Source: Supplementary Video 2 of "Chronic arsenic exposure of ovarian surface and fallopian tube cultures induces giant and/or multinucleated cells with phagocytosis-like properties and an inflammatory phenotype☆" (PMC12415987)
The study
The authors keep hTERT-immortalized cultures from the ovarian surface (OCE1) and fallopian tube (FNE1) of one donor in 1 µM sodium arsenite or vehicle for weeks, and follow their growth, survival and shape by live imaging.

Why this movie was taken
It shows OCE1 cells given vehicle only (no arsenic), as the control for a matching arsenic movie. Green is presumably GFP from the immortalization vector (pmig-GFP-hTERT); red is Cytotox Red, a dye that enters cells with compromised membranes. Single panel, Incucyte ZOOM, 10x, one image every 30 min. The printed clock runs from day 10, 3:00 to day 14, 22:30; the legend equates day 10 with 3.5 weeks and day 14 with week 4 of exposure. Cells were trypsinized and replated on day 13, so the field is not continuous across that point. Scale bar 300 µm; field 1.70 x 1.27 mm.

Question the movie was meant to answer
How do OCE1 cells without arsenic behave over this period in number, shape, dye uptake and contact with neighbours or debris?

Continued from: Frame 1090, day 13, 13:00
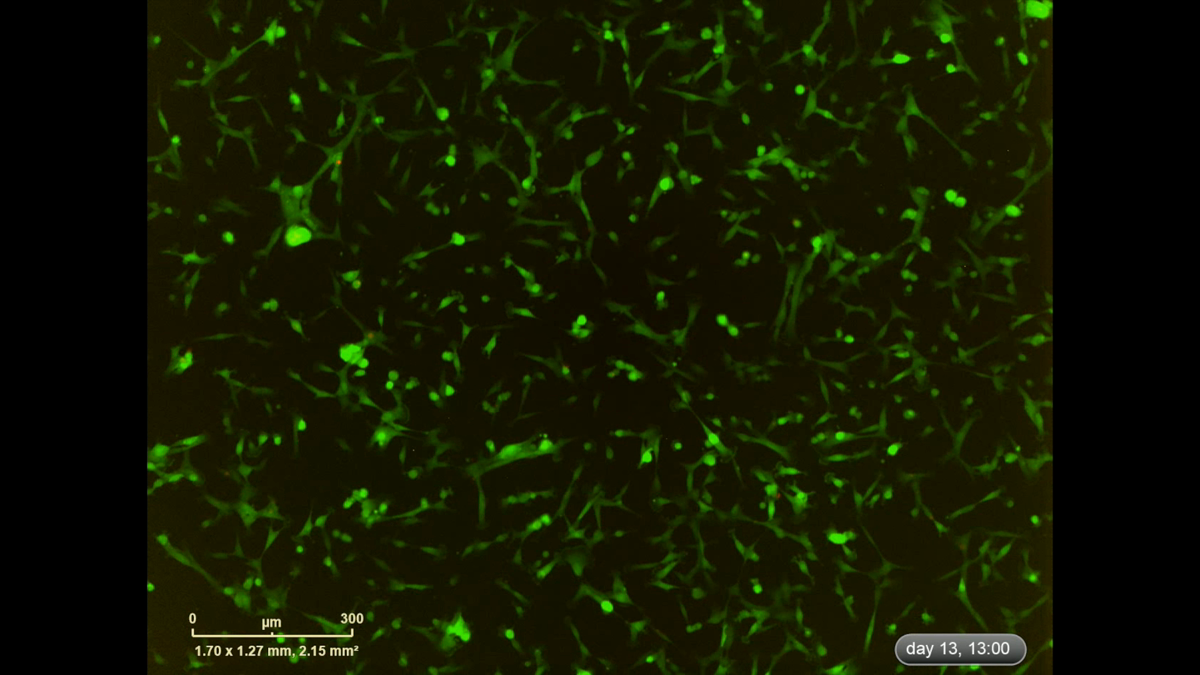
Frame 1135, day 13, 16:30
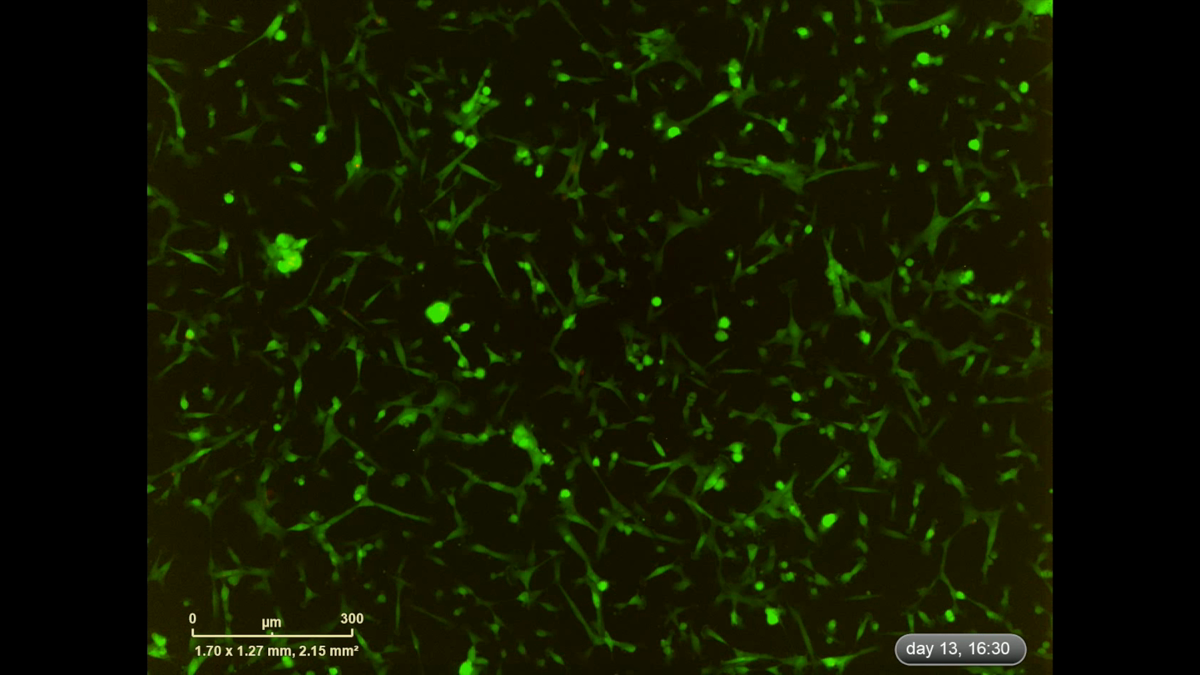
The OCE1 cells are keeping the two former clump sites as separate aggregates, now about 300 µm apart, and one is growing by taking in neighbours. The broadly spread cells beside the upper mass contract and round up onto it, mostly between 15:00 and 15:30, so its GFP-bright area roughly doubles and by 16:30 it is a lobed cluster. That favours several adherent cells over one giant rounded cell, with faint Cytotox Red signal still among them.

The lower mass travels about 180 µm, creeping roughly 70 µm by 15:00, then jumping nearly 80 µm in the next half hour. Until then a process and dim dye-positive piece lay on its leading side, so an attached spindle was probably pulling it. By 15:30 both are no longer evident and the mass is round, with fewer obvious attachments; sudden release or partial detachment could explain the jump.

One dye-positive speck stays on its spindle as that cell changes shape, again fitting carried cargo. A faint, diffuse dye signal also appears over a spindle from 14:30, either early membrane failure or out-of-focus debris. Most cells stay motile and dye-excluding, with smaller clusters elsewhere in the field, no sheet and no sign of replating yet.

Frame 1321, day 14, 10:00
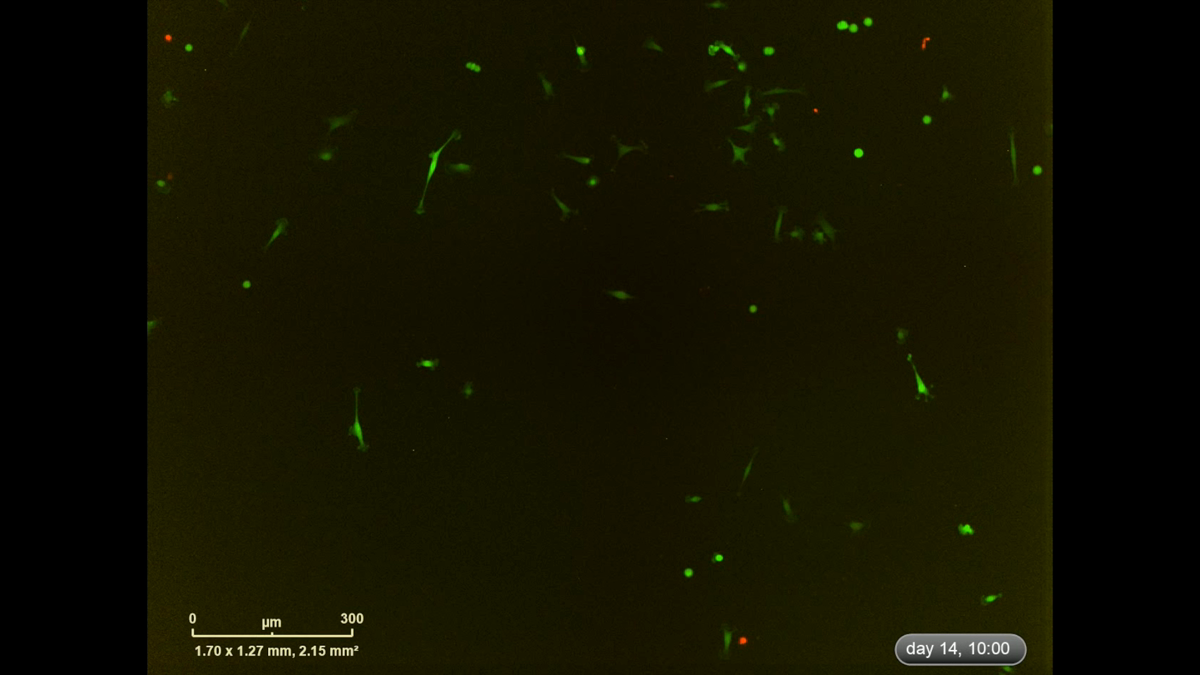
The OCE1 cells have been replated and are rebuilding their attachments one cell at a time. At 19:00 the culture was still dense, with both old aggregates present and a third formed by 18:00, hundreds of micrometres from the clump site, from dye-excluding cells with no evident debris. By 22:30 the field holds a few dozen, nearly all round cells, so the lower density reflects reseeding, not death, and the aggregates' fate cannot be followed. Trypsin cuts surface adhesion proteins and matrix; cells must engage integrins again before actin-driven protrusions can flatten them.

A few cells have extended by 3:00, but others lag: one stays round until at least 5:00, sends out two fan-tipped processes by 7:30 and is a long spindle by 10:00. A round pair persists to 7:30, then is apparently replaced by two flatter cells, whose GFP looks dimmer probably because they are thinner. Some cells remain round yet exclude Cytotox Red, so slow spreading has not meant membrane failure.

Few bodies are dye-positive, and most change place between views, as loose debris would. One stays put for hours beside a spindle with no sign of uptake, and a small speck holds its place from 6:30, so some debris is stuck to the substrate.

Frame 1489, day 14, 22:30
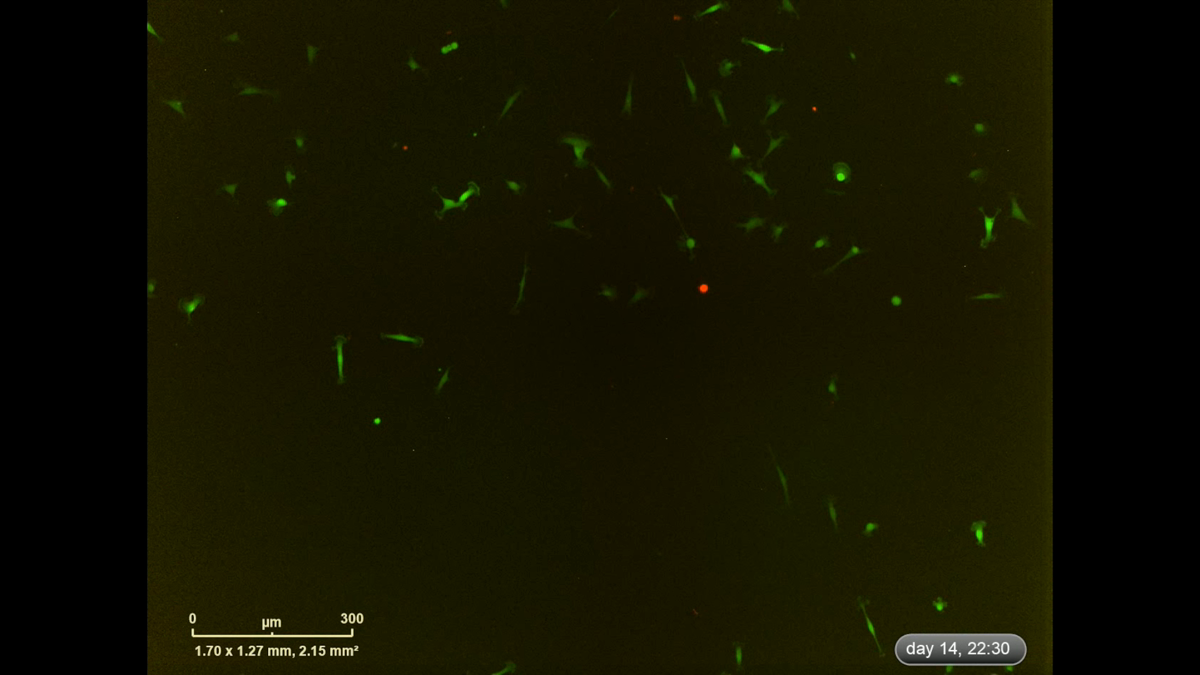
The replated OCE1 cells have largely recovered attachment and are dividing again. Far fewer round cells remain by 22:30, and most are crawling spindles or fan-edged cells.

An isolated mid-field spindle gives the clearest division: it rounds at 10:30 and is two equal round cells at 11:00. These stay joined, flatten under one outline by early afternoon, and part into two cells between 19:00 and 19:30. A GFP-bright spindle repeats the pattern, round at 20:00, two-lobed at 20:30, spread under one outline at 21:30, and two touching cells at 22:30. Daughters therefore seem to stay attached for hours before crawling apart, although a failed split followed by later separation would look similar at 10x.

Not every rounded cell recovers. One that stays round and dye-excluding becomes a touching pair at 16:00, probably dividing without having spread, then shifts and is gone by 18:30, as a weakly attached pair would be. Another rounded pair near the top persists through the interval while excluding Cytotox Red, too long for mitosis. Such losses, and migration, may be why the field still holds only about 50 cells.

The dye-positive body beside a spindle is gone by 12:00. Another, larger one lies beside a cell from 11:30 to 13:00, apparently moves about 600 µm by 14:30, then stays fixed; this is drifting debris that settled, not a local death. The vehicle culture ends sparse and viable, without a sheet.

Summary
OCE1 cells, kept dividing by hTERT, behave here as loosely connected, crawling spindles. GFP outlines living cells; Cytotox Red marks failed membranes. From day 10, 3:00, cells extend fan-tipped processes, probably actin-driven, and change neighbours within hours. They divide: one rounds, splits and respreads within an hour around day 10, 12:30. Separable cells roughly double, from about 245 to 525, by the evening of day 12. The count then falls to about 415 by day 13, 19:00, as cells bunch into clusters; no sheet forms. Many cells round up while excluding the dye, so rounding mostly does not mean death.

Between day 10, 17:30 and 18:30, across a missing scan and a shift of the field, a clump of about 20 dead bodies arrives with other debris, almost certainly settled from elsewhere. Cells gather on it. A piece leaves with a cell by day 11, 10:00, and the clump dims and breaks up through day 13. Pulling and piecemeal uptake fit best. Two compact, GFP-bright masses remain there and separate to about 300 µm by day 13, 16:30.

Replating falls between day 13, 19:00 and 22:30. The sparse, round cells reattach over hours, resume crawling, and divide again from day 14, 10:30.

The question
The movie answers this partly. Without arsenic, OCE1 cells about double over 2.5 days, then plateau or fall in count; overlap in clusters makes the late fall hard to read. The lower density on day 14 reflects reseeding, and about 50 cells remain throughout that day despite divisions. Shape is clear: mostly motile spindles, with rounded cells and, on day 13, compact clusters. Dye uptake in attached cells stays rare, and contact with dead material causes no evident spreading death. Neighbour contacts are mostly brief, except in the day 13 clusters and between daughters. Engulfment of debris is suggested but unresolved at 10x. The matching arsenic movie (Video 1) is far sparser, with larger, flatter cells, but comparing rates needs matched starting densities. Video 4, also vehicle, is this same field followed from day 7, so it is not an independent replicate.

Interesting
First, OCE1 cells may clear dead neighbours. When a dye-positive pair separated on day 11, the body carried by a cell dimmed by half within hours while the other stayed bright until day 13. That one then lost most of its signal within half an hour while lying on a cell. I am moderately confident of handling, less of digestion, since rupture would also lose dye. Confocal imaging of pH-sensitive labelled dead cells, with and without actin or phagocytosis inhibitors, would test uptake.

Second, compact aggregates form at high density. One doubled in area as spread neighbours contracted onto it, which favours multicellular clusters. A third arose away from the debris, so dead material is probably not required. Confidence is moderate, from three aggregates. Nuclear labelling, cadherin staining and plating at several densities, with and without added dead cells, would test this.

Third, after replating, two dividing cells split into two lobes, lay under one outline for up to eight hours, then parted. Daughters may stay bridged, or cytokinesis may sometimes fail at first. Replated cells also spread at very different speeds, and one probably divided without spreading. The timing is clear; the cause is a guess. A nuclear and midbody reporter with imaging every few minutes would separate these.

